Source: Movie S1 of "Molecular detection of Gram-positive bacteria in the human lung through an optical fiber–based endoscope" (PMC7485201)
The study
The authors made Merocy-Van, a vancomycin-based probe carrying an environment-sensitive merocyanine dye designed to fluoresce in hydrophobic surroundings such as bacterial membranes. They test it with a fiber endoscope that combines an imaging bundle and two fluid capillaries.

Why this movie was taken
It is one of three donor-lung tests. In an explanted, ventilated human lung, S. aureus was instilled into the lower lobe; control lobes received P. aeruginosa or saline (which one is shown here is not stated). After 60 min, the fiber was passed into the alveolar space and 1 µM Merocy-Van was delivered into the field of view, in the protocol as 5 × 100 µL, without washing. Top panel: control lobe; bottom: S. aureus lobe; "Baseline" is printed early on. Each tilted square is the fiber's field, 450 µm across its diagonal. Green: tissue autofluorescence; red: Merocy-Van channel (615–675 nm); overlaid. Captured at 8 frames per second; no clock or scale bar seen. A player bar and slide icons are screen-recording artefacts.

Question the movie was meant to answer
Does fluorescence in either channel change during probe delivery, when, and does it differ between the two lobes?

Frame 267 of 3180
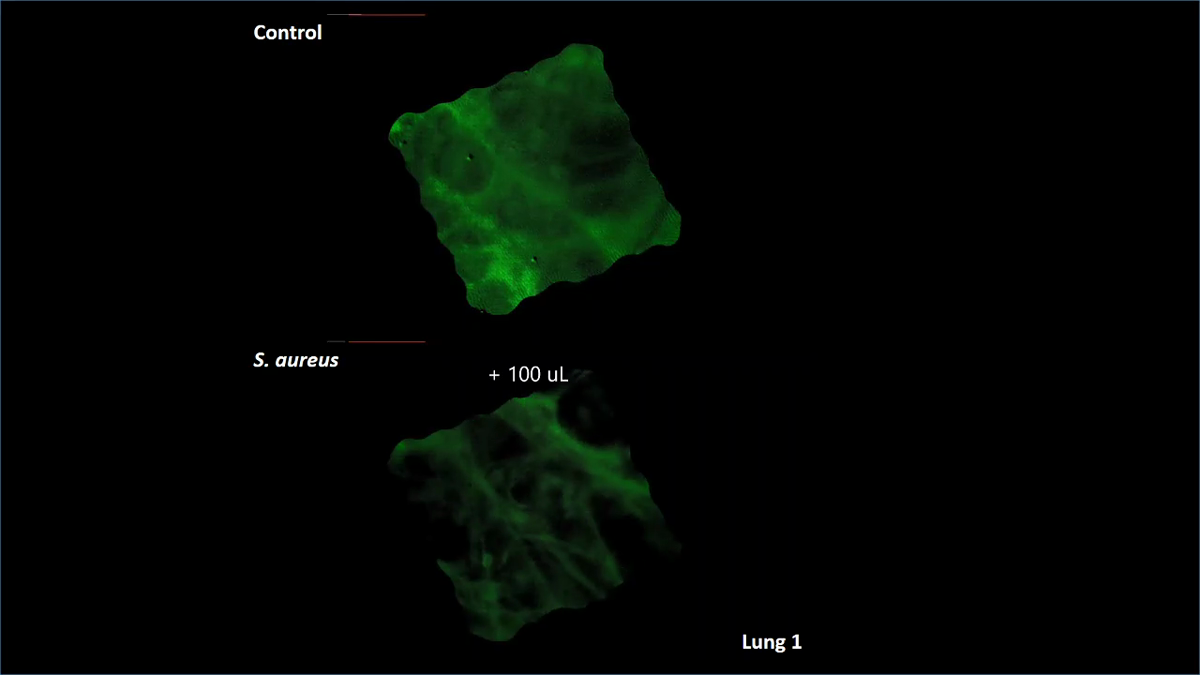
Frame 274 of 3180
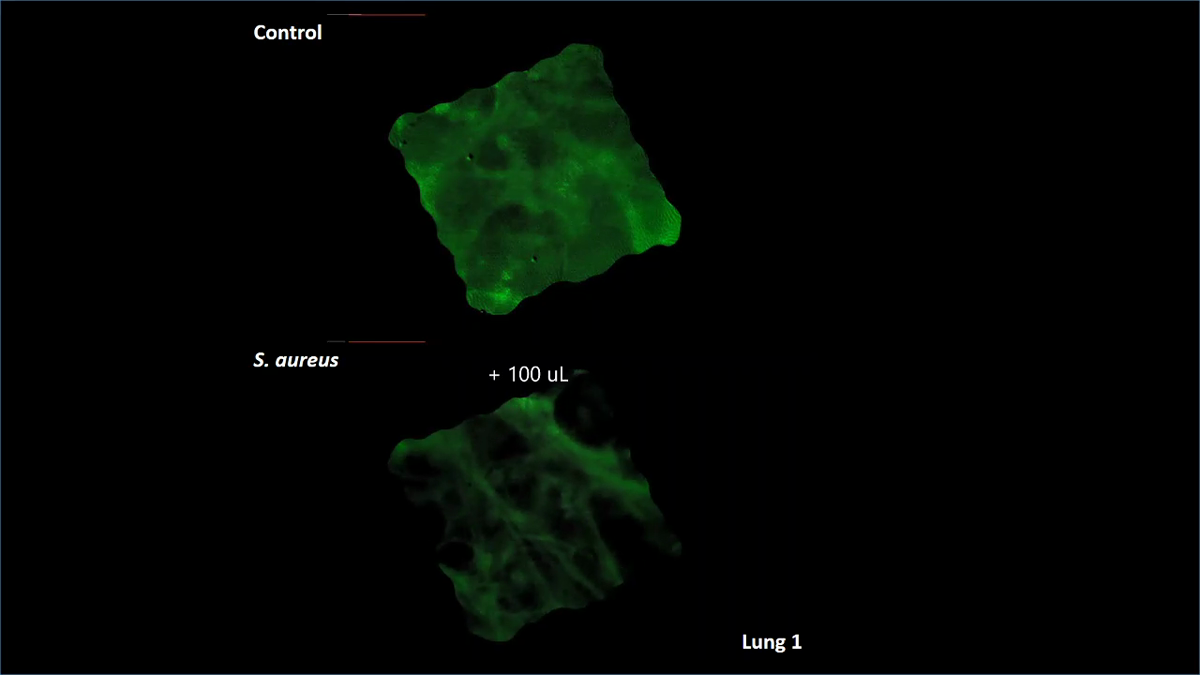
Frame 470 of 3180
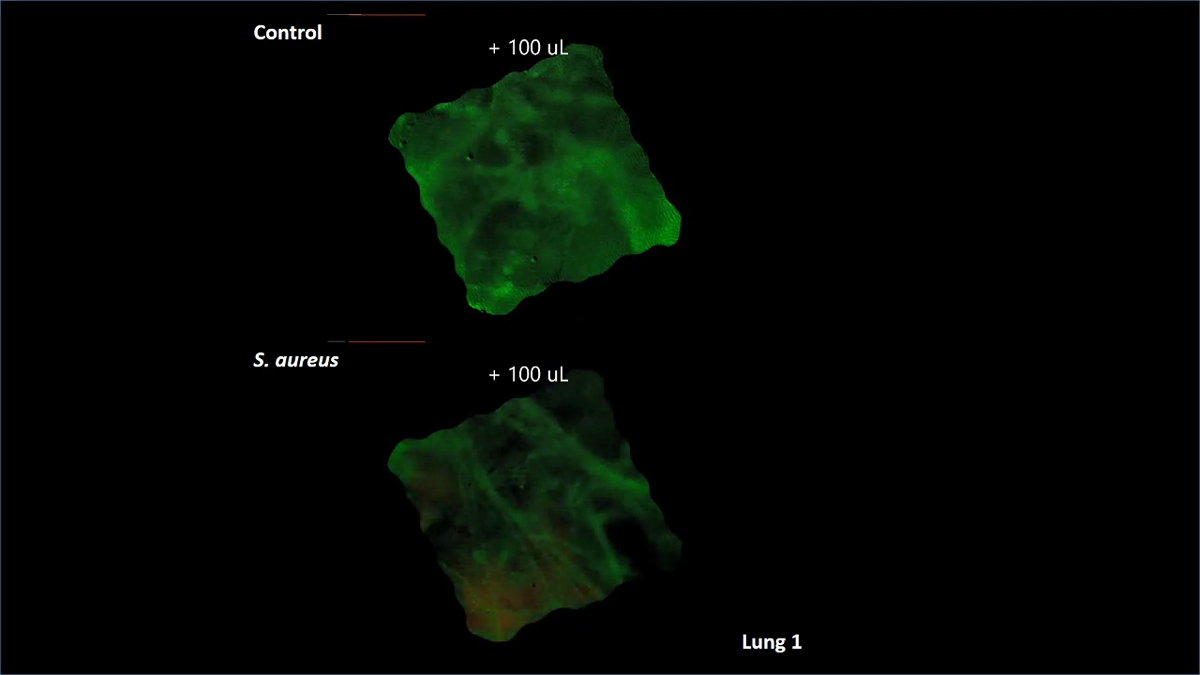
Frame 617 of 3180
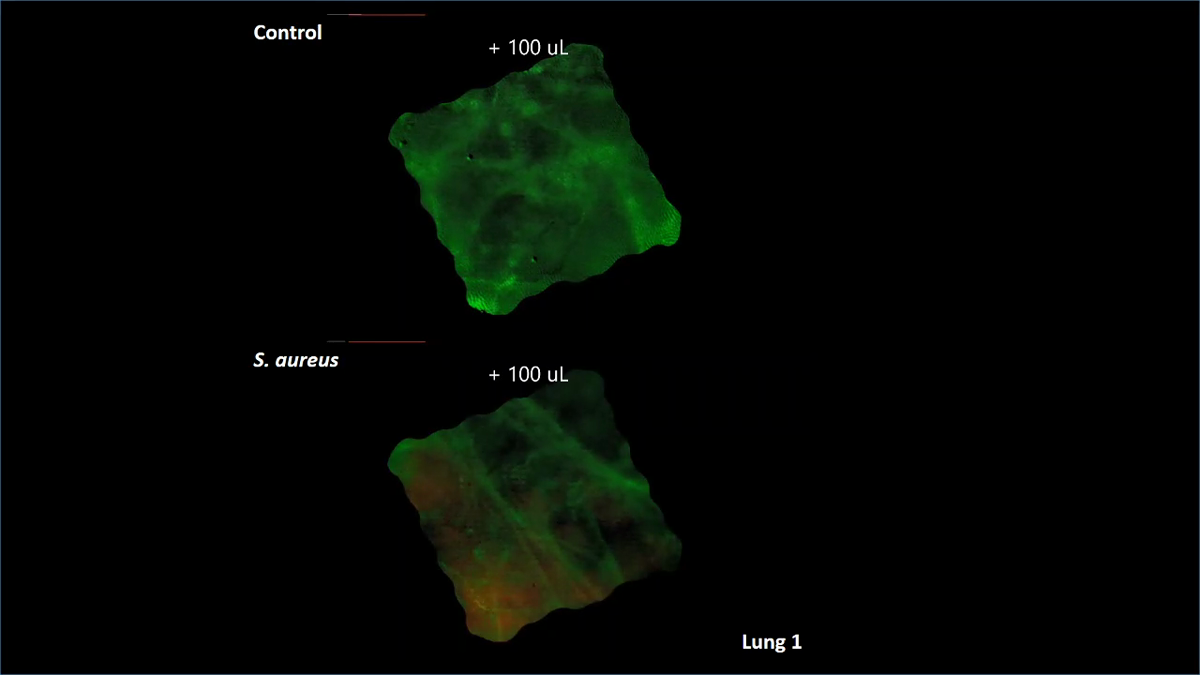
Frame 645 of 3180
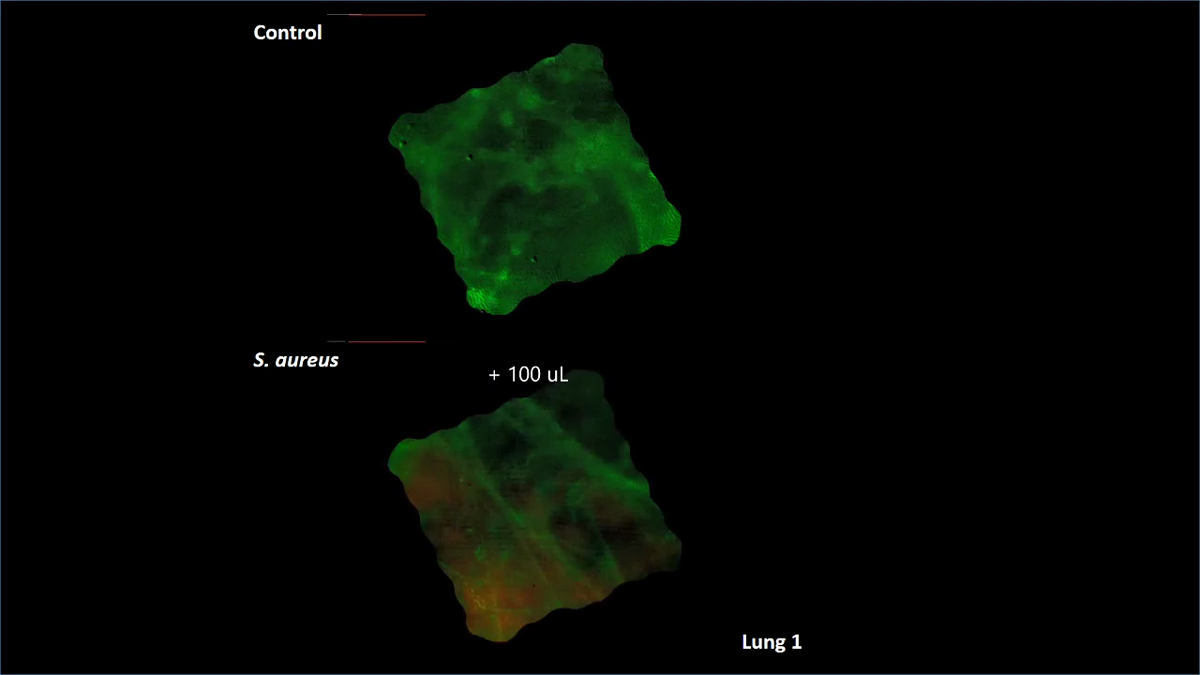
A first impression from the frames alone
The site that lights up barely moves, while the control tissue moves rhythmically. Frames: from the early rearrangement until about frame 2800, the elastin-rich strands of the S. aureus lobe hold nearly the same positions through four doses and several probable joins. The control tissue repeatedly withdraws and returns, with a period near 150 frames in its later recordings. Known: a fiber wedged in a small airway, or a fluid-filled or poorly ventilated unit, can immobilise tissue and trap instilled fluid. Inference: the two sites may differ in ventilation and fluid retention as well as in bacteria. A still, flooded site would keep and concentrate dye, while a breathing site could disperse it or hold air. This could inflate the difference between lobes without any binding. It could also be a real effect of the S. aureus instillation, through added fluid or local collapse. Either way it is a confounder that the lobe label does not remove.

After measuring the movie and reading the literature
Glowing lung site is still; comparison site moves
In one of three donor lungs the infected spot that lit up hardly moved while the comparison spot moved, but in another lung both spots moved and still only the infected one lit up broadly, so stillness is not required for the glow, though it may change how bright it reads.

What could not be tested comes first. No inert dye, ventilator trace or still saline site exists in these movies, so fluid retention and the cause of stillness remain untested.

The observation holds for the one lung it was made in. In Lung 1, between frames 290 and 2685, the tissue under the fiber in the S. aureus lobe was displaced by more than 3 pixels (about 4 µm) in 0 of 126 sampled frames, the control tissue in 103 of 126. The fiber's fine pattern can fake stillness, so it was suppressed; injected 8-pixel shifts read 6-7, and real late movement of the same site was caught in 11 of 16 frames. Motion of a pixel or two is not excluded.

The rhythm is weaker than first described. Three late control withdrawals are 150 frames apart, one breath at the stated 12 per minute if playback is 30 frames per second; earlier ones are irregular. In one of five windows a faint 150-frame brightness signal is as large at the S. aureus site. The control panel is a held frame after about 2690.

Does stillness explain the glow? It is not required: Lung 3's S. aureus site moves strongly and turns red, while its moving control shows only small spots. That is one lung. Lung 2 cannot supply a still, dark control, because its tracking failed the injection test; my earlier claim is withdrawn. Against dismissing motion, Lung 3's red is about twice as high in still as in moving frames (83 and 93 frames), and red rose on average in still steps and fell in moving ones in Lungs 1 and 2. Dose, time and lost contact confound this. I put motion or retention as sole cause near 7%, and as a modifier of effect size near 55%.

The stillness predates visible red, which favours placement or a poorly ventilated unit over probe flooding. Lobe position differs by design.

Figure 3h shows what the movie hides: the Lung 1 control does turn red, to about a fifth of the S. aureus level, then drops near a withdrawal by my alignment. Movie red reaches black at about 28-30 on the figure's scale, so that rise would be drawn black if panels share settings. Figures S5 and S6 could not be displayed.

The nearest opened paper treats breathing motion as an artefact to remove (PMC12251131). What remains is an unmatched-motion caution for one no-wash probe comparison: a new instance of a known problem, which does not overturn the paper's result.

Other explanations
1. Retention in a still site makes the whole difference without binding (7%). For: no wash; Lung 1; the Lung 3 still/moving contrast above. Against: Lung 3's moving S. aureus site lights and its moving control does not (1 lung); red change against motion correlates -0.05, 0.00 and +0.37 in Lungs 1-3. Missing test: still control site plus inert dye.
2. Probe did not reach the controls, or air shielded them (about 20% as contributor). For: ring resembling a bubble in the Lung 2 control. Against: control red rises in Fig. 3h for Lung 1; small yellow spots in the Lung 3 control. Open for Lung 2.
3. S. aureus instillation itself stiffens or floods the tissue (about 10%). Against: Lung 3's S. aureus site moves freely. Both lobe types may receive 2 mL of instillate.
4. Apparent stillness is fiber pattern, saturation or codec (under 5% for Lung 1). Coarse tracking with injection and a true-motion control rejects it. For Lung 2 this rival stands.
5. Lobe position: S. aureus always lower lobe, controls upper or middle. Untestable here.

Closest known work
Nearest: PMC12251131 (opened, passages): breathing and fiber handling cause motion artefacts in pulmonary endomicroscopy; frames are discarded or registered. Same phenomenon. Left as new: motion unmatched between the infected and control sites of a no-wash probe test.
PMC7485201 (source, opened): same data, no motion analysis found.
PMC6557859 (opened, passages): bacterial versus control segments in ex vivo lung, redundant frames removed; no motion or retention control found in passages.
PMC9951616 (opened, passages): no-wash intra-alveolar delivery in ventilated human lung; confounder not found in passages.
PMC7145899 (opened, passages): review; injured alveoli move heterogeneously, including stunning; fluid filling changes their optical appearance. No fiber delivery.
PMC6485003, PMC5755507, PMC7338482: search openings only.

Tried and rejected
My earlier claim that Lung 2's control is as still as its S. aureus site was withdrawn: 8 px injected read as 1.5-6 px (control) and 0-6.5 px (S. aureus), and coarse tracking disagreed. Fine tracking in Lung 1 also reads low, so it was replaced by coarse tracking. Codec blips were rejected as breathing. Whole-movie registration to frame 1201 gave apparent shifts up to about 8 px at NCC about 0.5, judged unreliable because red changes appearance. A check crashed part-way and was redone; a check returned nothing and was redone lighter, without the Lung 3 coarse check, so Lung 3 motion rests on fine tracking and frames seen. 150-frame fits in Lung 3 are mostly poor.

